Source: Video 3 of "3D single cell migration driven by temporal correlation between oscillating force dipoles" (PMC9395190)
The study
The authors film single fibroblasts, mainly mouse NIH3T3, inside a soft three-dimensional cell-derived matrix (a protein meshwork laid down by a cell layer that is then removed by lysis). They follow cell movement, matrix deformation and fluorescently labelled cell proteins together.

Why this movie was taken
It is part of the basic description of cells in this matrix. Fibronectin, marking the matrix fibres, is yellow; zyxin, a focal contact protein (RFP-zyxin in the paper's methods), is red. No drug treatment is mentioned; the caption does not name the cell line, probably NIH3T3. The movie is a 3D rendering in a bounding box, with a small overview inset at top right. The view can be rotated and zoomed, so apparent movement may come from the viewpoint. The scale bar, bottom left, changes with zoom (50 µm in the first frame, 30 µm in the last). The clock, bottom right, reads 0:00:00 in the first frame and 0:01:45 in the last (caption: hh:mm:ss); the frame interval is not stated. The colour strip beside it is labelled Time.

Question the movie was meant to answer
Where is the zyxin signal in cells within the matrix, and how do it, the cells and the surrounding fibres change over time, if at all?

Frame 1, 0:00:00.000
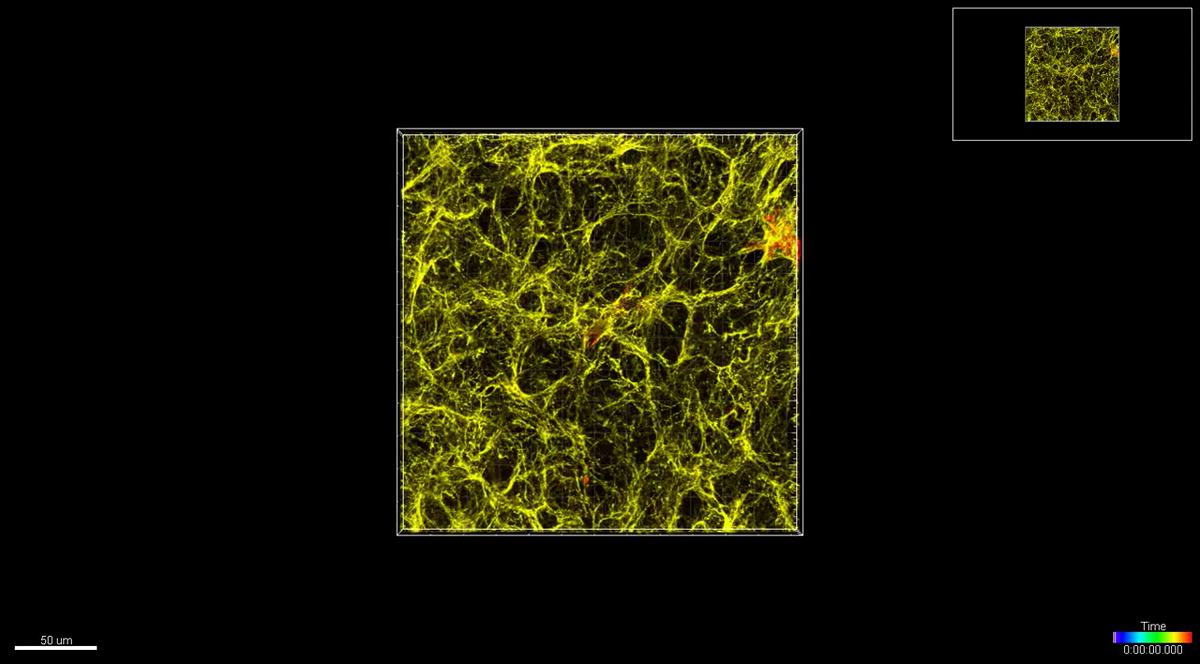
Fibroblasts are sitting inside a fibronectin meshwork that an earlier cell layer built and left behind when it was lysed. The fibres form a continuous net of thick bundles and fine strands around rounded gaps, some perhaps spaces once filled by the original cells. In fibroblasts generally, integrins bind fibronectin outside the cell and connect through adaptor proteins to actin, so myosin contraction can pull on the fibres. Zyxin joins these contacts as they mature under tension, so its clusters mark probable sites of force transfer, though it does not measure force.

Only two cells are evident in a field about 240 µm wide. One, cut off by the edge of the volume, shows zyxin in several radiating streaks where fibronectin is especially dense, so it may have gathered fibres inward; a single time point cannot exclude that it settled on an already dense patch. The other, near the centre, is probably elongated: weaker zyxin lies in patches toward two ends, about 45 µm apart, along a fibre tract, as expected of a cell anchored at both poles. A small isolated zyxin spot could be a fragment. The coming frames should test whether these contacts persist, and whether fibres move with them.

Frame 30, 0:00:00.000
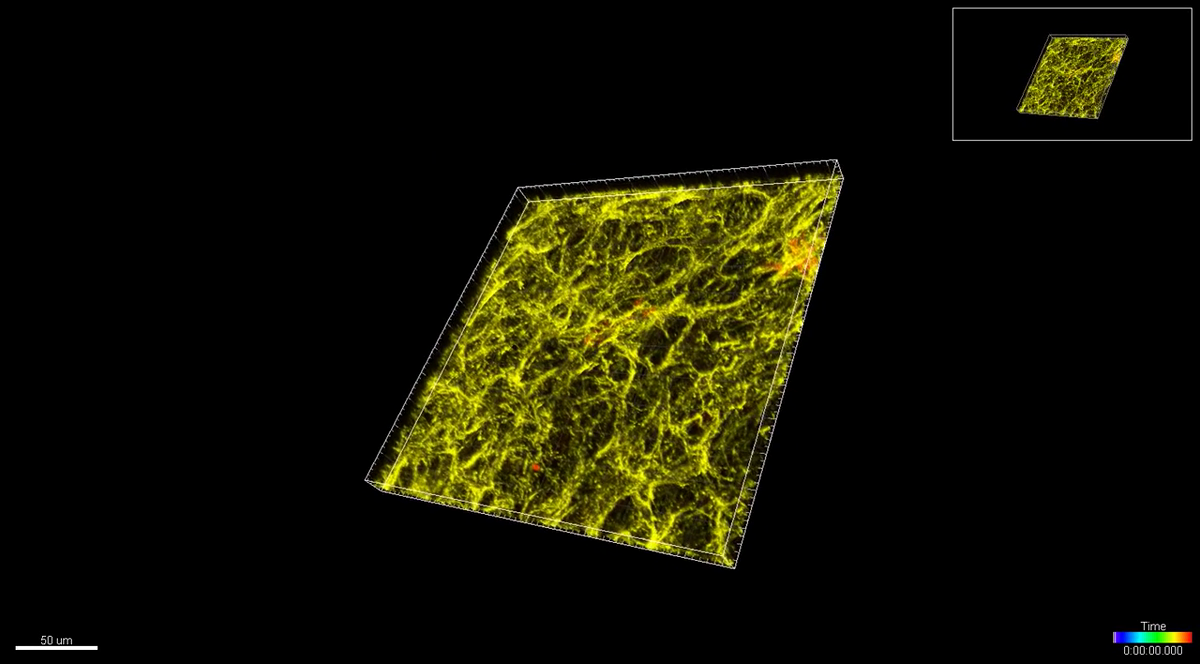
Nothing biological has happened yet: the clock still reads zero, and the same fibroblasts and matrix are being viewed from an oblique angle. The gaps that seem to narrow and the fibres that seem to realign are effects of tilt, not contraction by the cells.

The tilt does show that the imaged fibronectin meshwork is a shallow layer, far wider than deep. A fibroblast in such a layer would probably have to spread mostly sideways, yet could still touch fibres above, below and beside it, unlike a cell on flat plastic.

The central cell's zyxin patches stay beside the same fibre tract as the view changes, and the edge cell's zyxin stays within its dense fibronectin. Zyxin and fibres therefore probably lie at similar depths, as expected if the contacts grip that matrix, although this modest tilt cannot prove attachment. The isolated zyxin spot remains compact and unconnected to either cell, still fitting a fragment. Whether any contacts persist or pull remains untested.

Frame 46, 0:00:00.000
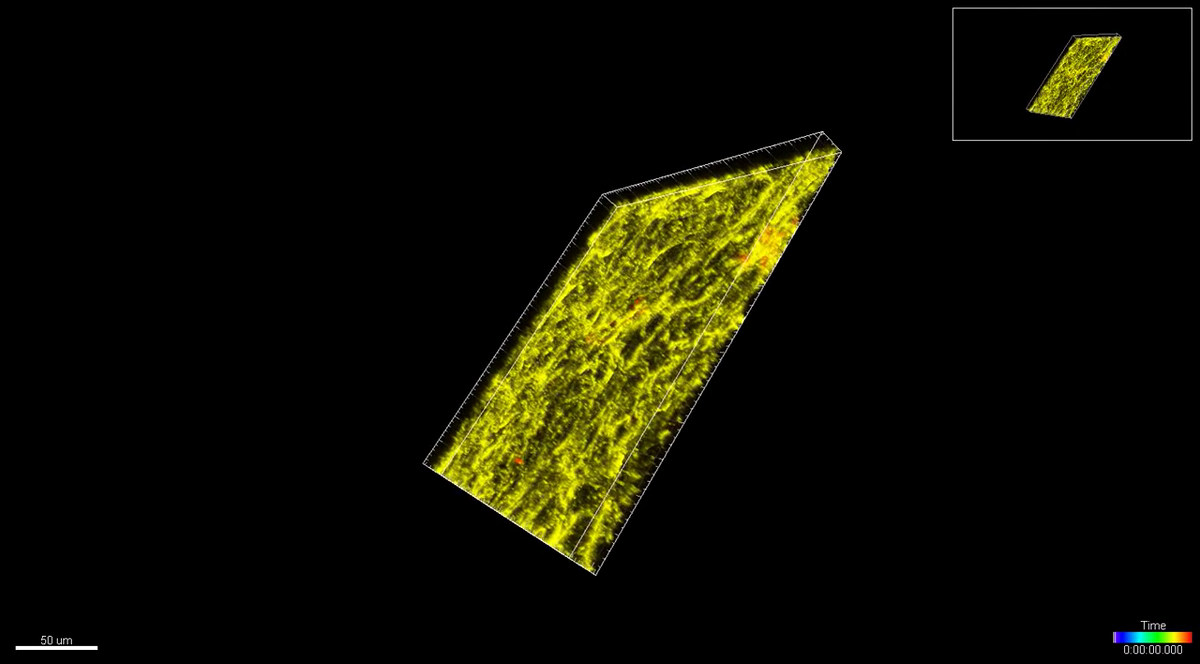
The fibroblasts and matrix have still not advanced in time: the clock reads zero while the volume turns further toward its side. The meshwork's apparent crowding and alignment therefore come from the steeper view and probably from blur along the depth axis, not from fibres being pulled together.

This larger tilt is a stronger test of depth, but a coarse one. The central fibroblast's zyxin patches keep their place along the same fibronectin tract, and the edge cell's zyxin stays within its dense fibronectin, whereas a cell lying far above or below those fibres should have slid away from them. The whole matrix layer is shallow, however, so a cell resting on one face of it would shift by only a few micrometres against the fibres. The view therefore places both cells at or near these fibres without separating embedded from surface-bound. Closeness at this resolution still does not show integrin attachment or traction, which needs later time points.

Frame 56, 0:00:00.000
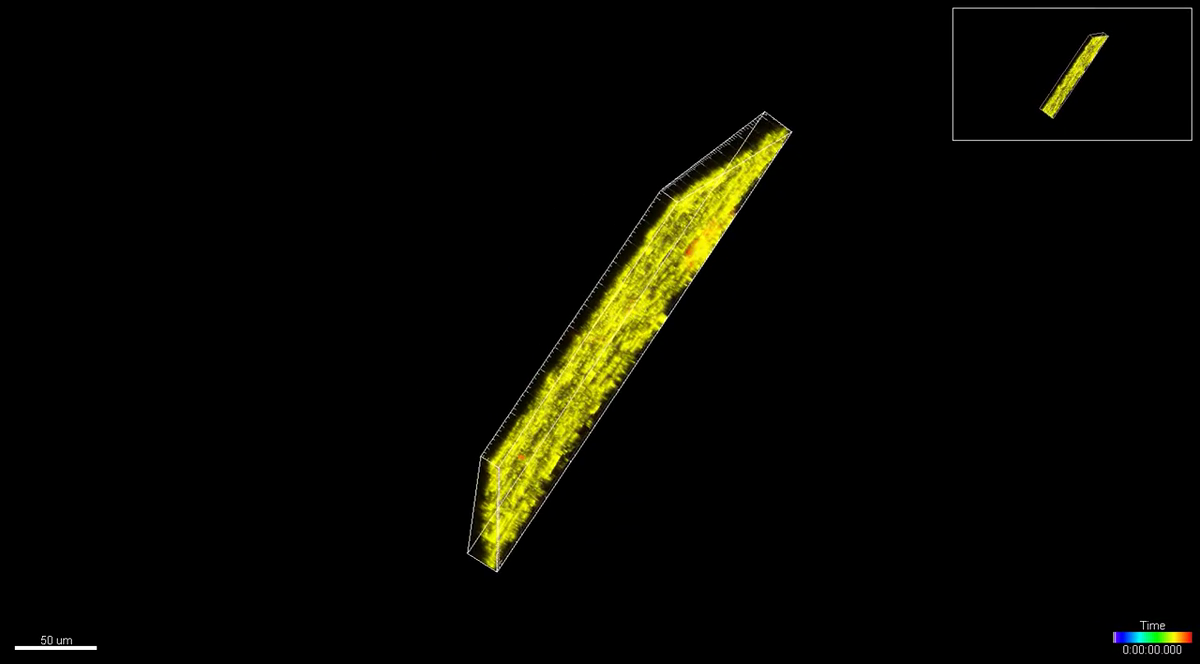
The fibroblasts are still at time zero, so neither cell has moved or remodelled a contact. The matrix is now seen close to edge-on, and the imaged box is only some 20 to 25 µm deep, with a thinner slab of fibronectin inside it. That is room for a flattened fibroblast with fibres above and below it, but it limits how far one could reach in depth.

The central cell's zyxin fades gradually into the fibronectin signal as the view steepens. This is masking by more matrix along the line of sight, not contact disassembly. It fits a cell lying among fibres, but the cell can no longer be followed well enough to place its depth, so embedding remains an inference. The edge cell's stronger zyxin stays visible within its dense fibronectin, with spots apart from one another, so its contacts may occupy more than one depth, although some of that separation is still sideways. Traction remains untested.

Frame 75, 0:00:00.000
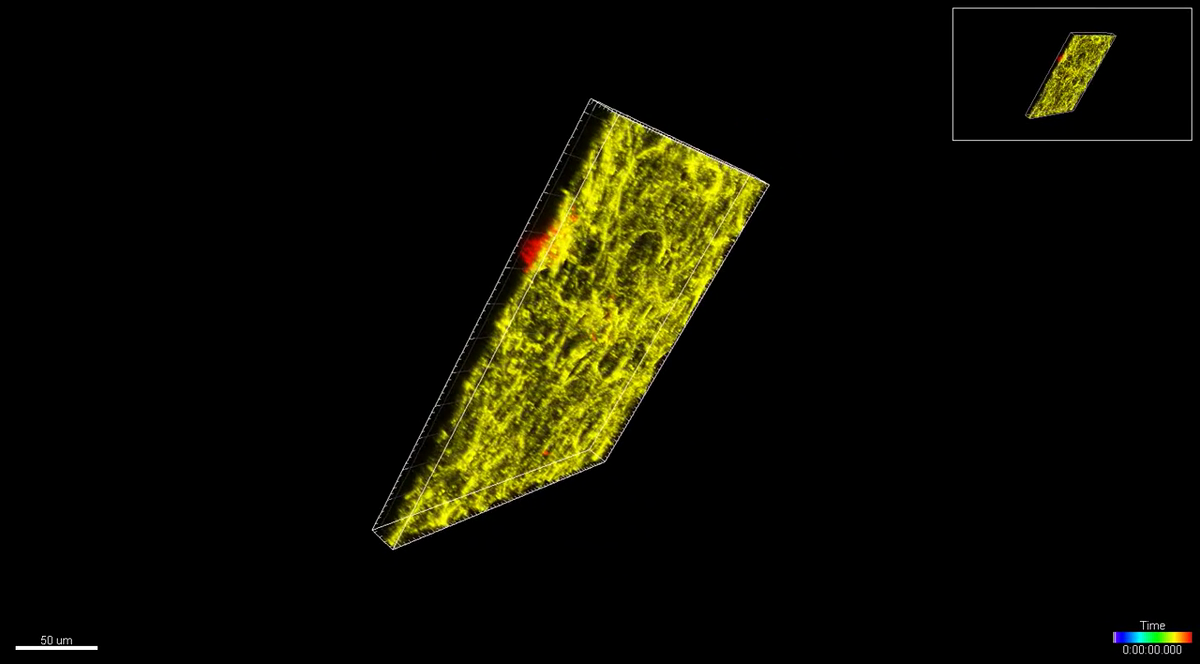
The fibroblasts are still at time zero; the rotation has passed edge-on to the opposite side, exposing how the edge cell sits. Much of its zyxin forms a compact mass bulging out of one face of the fibronectin layer, by roughly 7 µm from a layer about 10 µm thick, with weaker signal continuing into the dense fibres beside it. A thick cell body, cut through by the edge of the volume, would give this picture: diffuse cytoplasmic zyxin in the bulge and contacts at the matrix side. Depth blur of a bright signal may exaggerate the bulge. It appeared abruptly because the matrix stopped hiding it, not because zyxin was recruited.

The edge cell is therefore only partly embedded, probably anchored from one surface. The central cell's faint patches reappear within the fibre tract, confirming masking rather than contact loss. At the moment of edge-on view, its dim zyxin also stood on the same face, only a few micrometres proud, so it too may partly protrude.

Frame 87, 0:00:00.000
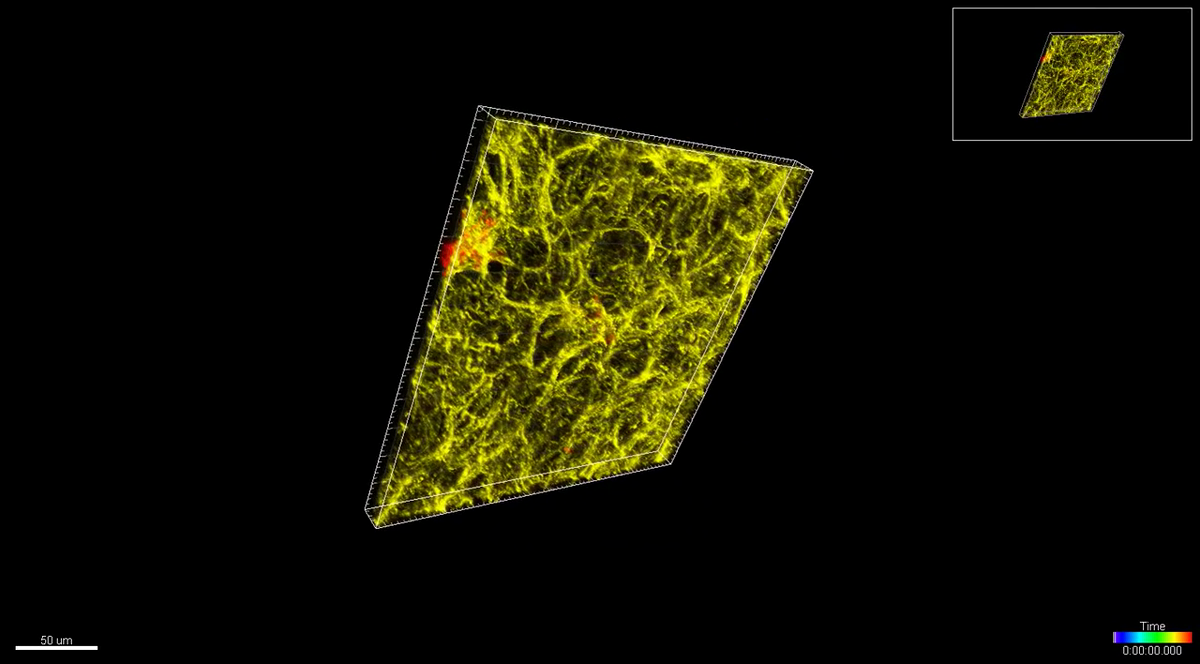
The fibroblasts are still at time zero, so no contact has formed, moved or pulled. As the matrix turns back toward face-on, its gaps widen and its fibres spread apart only because less of the meshwork overlaps along the line of sight.

The edge cell now shows two differently organised zyxin pools. A compact mass stays at the cut edge of the volume, while short patches and streaks fan out through the dense fibronectin beside it, some reaching the rims of neighbouring gaps. This supports a cell with its thick body to one side and its adhesive processes among the fibres. The streaks are the more likely focal contacts; the mass is probably diffuse cytoplasmic zyxin, although stacked contacts could look similar.

The central cell's zyxin emerges again as a few small patches interleaved with the same fibre tract, favouring contacts on those fibres over a random overlap. A bulge of only a few micrometres would not show from this angle, so this view neither supports nor weakens its slight protrusion.

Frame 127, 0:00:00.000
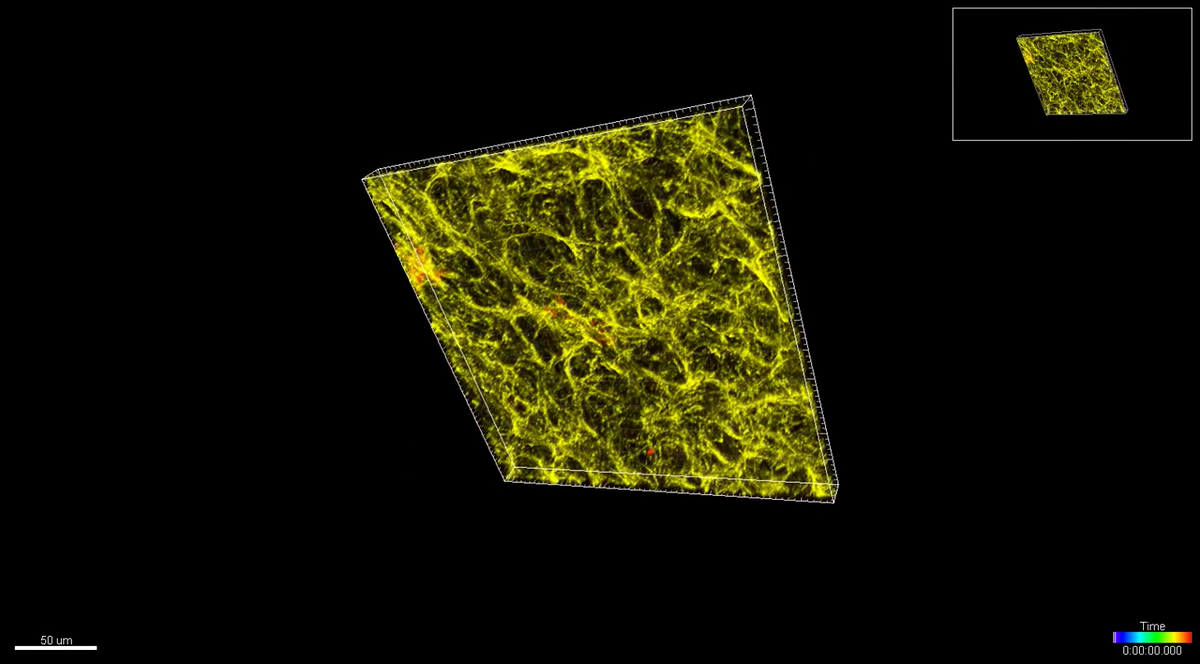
The fibroblasts are still at time zero, so zyxin has been neither lost nor recruited; the volume has simply swung through face-on to the opposite tilt.

The edge cell's compact zyxin mass drops out of sight as the cut side of the volume turns away, leaving short streaks among the dense fibres. The mass therefore probably lies deeper from this side, with fibronectin between it and the viewer, while the streaks run among the fibres themselves. That fits a thick cell body to one side of the matrix, with adhesive processes reaching in. Because the mass sits at the cut border, however, part of the earlier "bulge" may just be the cell's interior exposed there.

The central cell's zyxin spreads out again into separate patches along the same fibre tract, supporting an elongated cell with several attachment sites. The isolated spot stands out more clearly with less matrix masking it, still apart from either cell.

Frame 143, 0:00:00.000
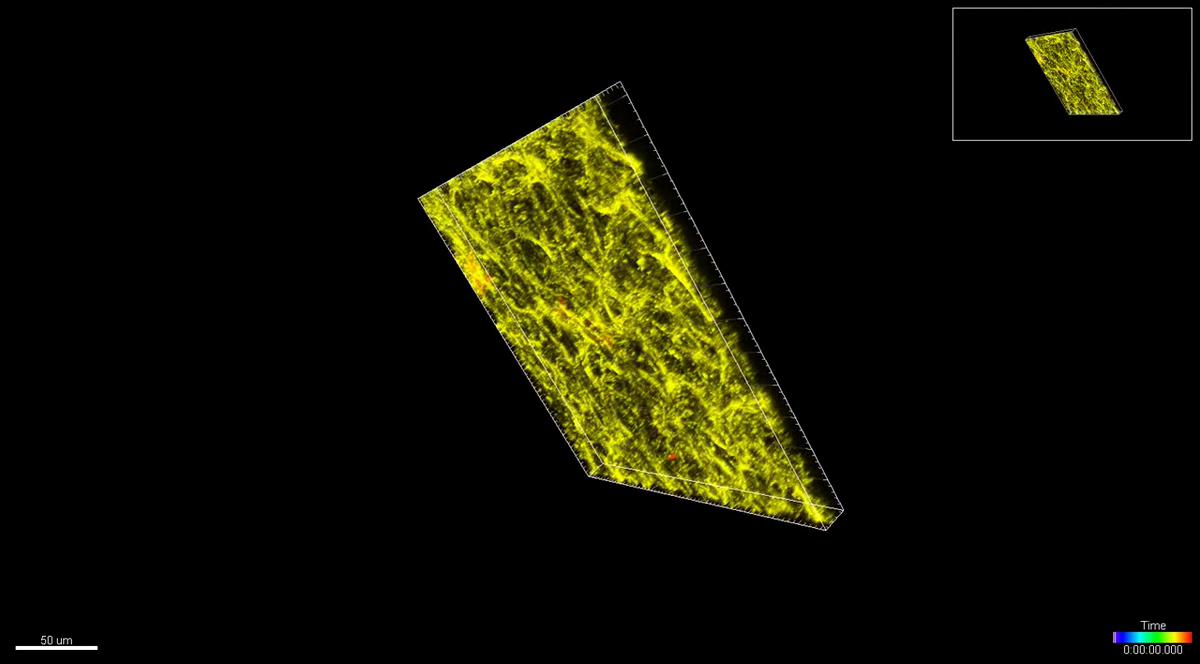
The fibroblasts remain at time zero, so this steeper view from the opposite side shows no contact turnover or fibre movement. The narrowing of the matrix gaps is again foreshortening.

The central cell's zyxin patches stay along the same fibronectin tract under this opposite tilt too. Matching depth from both directions makes chance overlap less likely and fits adhesions on, or very near, those fibres. The edge cell's radiating streaks shorten and merge with the dense fibronectin as they are seen end-on, so the contacts have not been lost or drawn together.

Along one side, the fibronectin now ends in an uneven, fuzzy margin, with thick bundles standing out and an almost empty strip beyond. The matrix therefore seems to have a bumpy free surface and not to fill the imaged depth, although depth blur softens this boundary. Such relief could let a fibroblast nestle among fibres while partly exposed. Traction is still untested.

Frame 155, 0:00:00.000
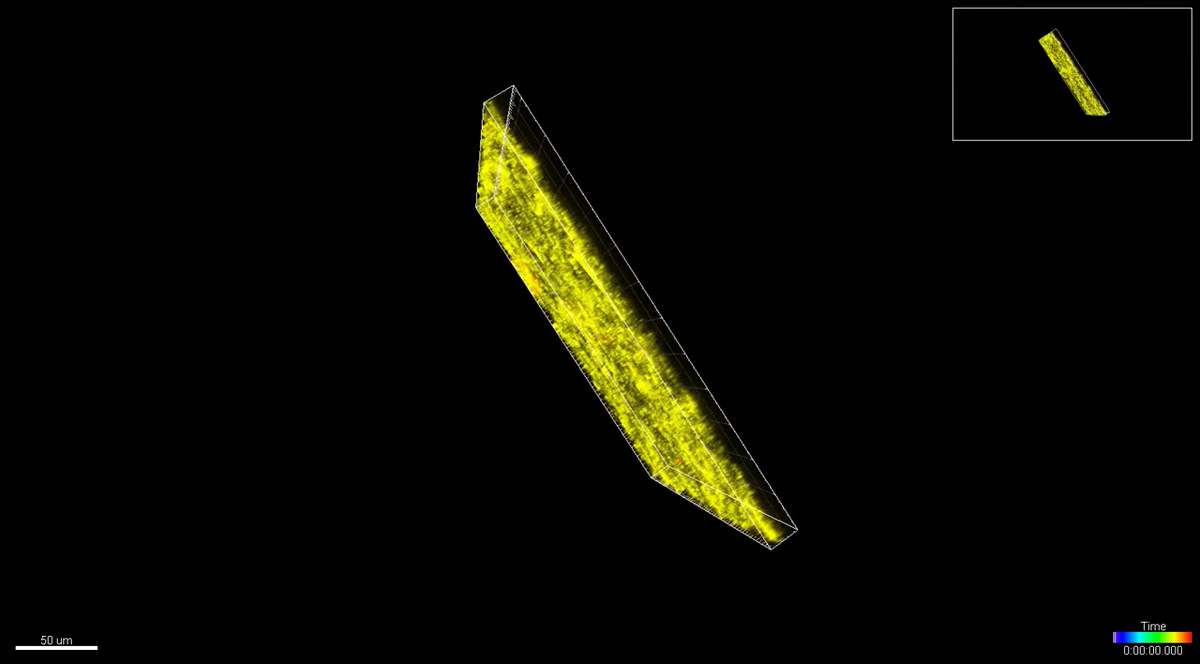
The fibroblasts are still at time zero. The volume has swung almost edge-on again, so the apparent packing of the fibronectin into a dense band is overlap along the line of sight, not matrix compaction.

The central cell's zyxin sinks gradually into the fibronectin signal, as it did near edge-on from the other side. Masking from both directions fits a thin cell with matrix around or close beside it. No zyxin stands clear in the nearly empty strip beyond the bumpy fibronectin margin, so this view gives no support for that cell protruding, although weak signal could be hidden.

The edge cell's zyxin stays blended with dense fibronectin at the cut border, without a distinct bulge here. Its adhesive part therefore still looks embedded, while the position of its thicker body remains uncertain. The isolated spot dims but stays compact and separate. Contact turnover and traction remain untested.

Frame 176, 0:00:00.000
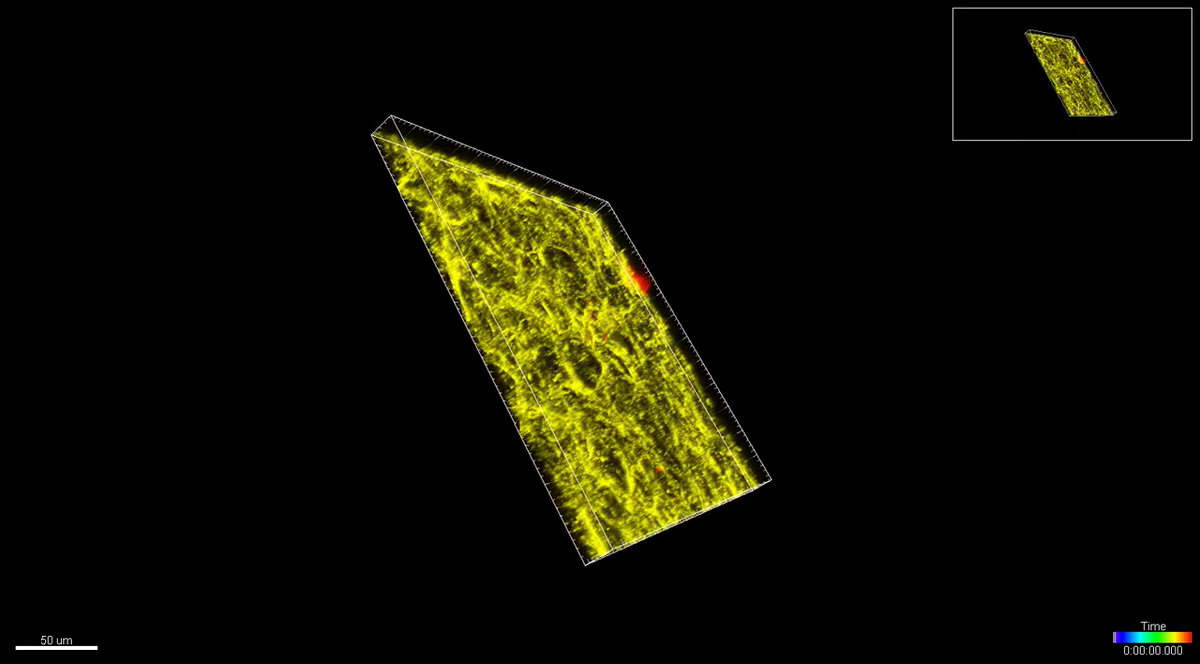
The fibroblasts are still at time zero, so the zyxin that comes into view has been unmasked by the rotation, not recruited.

Passing edge-on shows two zyxin masses standing out from the same face of the fibronectin layer, its bumpy free surface: a bright one at the edge cell and a fainter one some 40 µm along, probably the central cell. This repeats the earlier edge-on view from the other side, so the central cell too probably lies partly exposed, with its thicker body a few micrometres proud of that face, although depth blur may exaggerate the relief.

As the volume opens again, the edge cell's mass stays prominent, whereas the central cell's fainter signal becomes small patches among the fibres. Both fibroblasts may therefore have settled on this surface and sent adhesive processes into the meshwork, an arrangement that would let them grip fibres beneath and beside them. Diffuse cytoplasmic zyxin probably contributes to the masses, so they need not be adhesions. Traction remains untested.

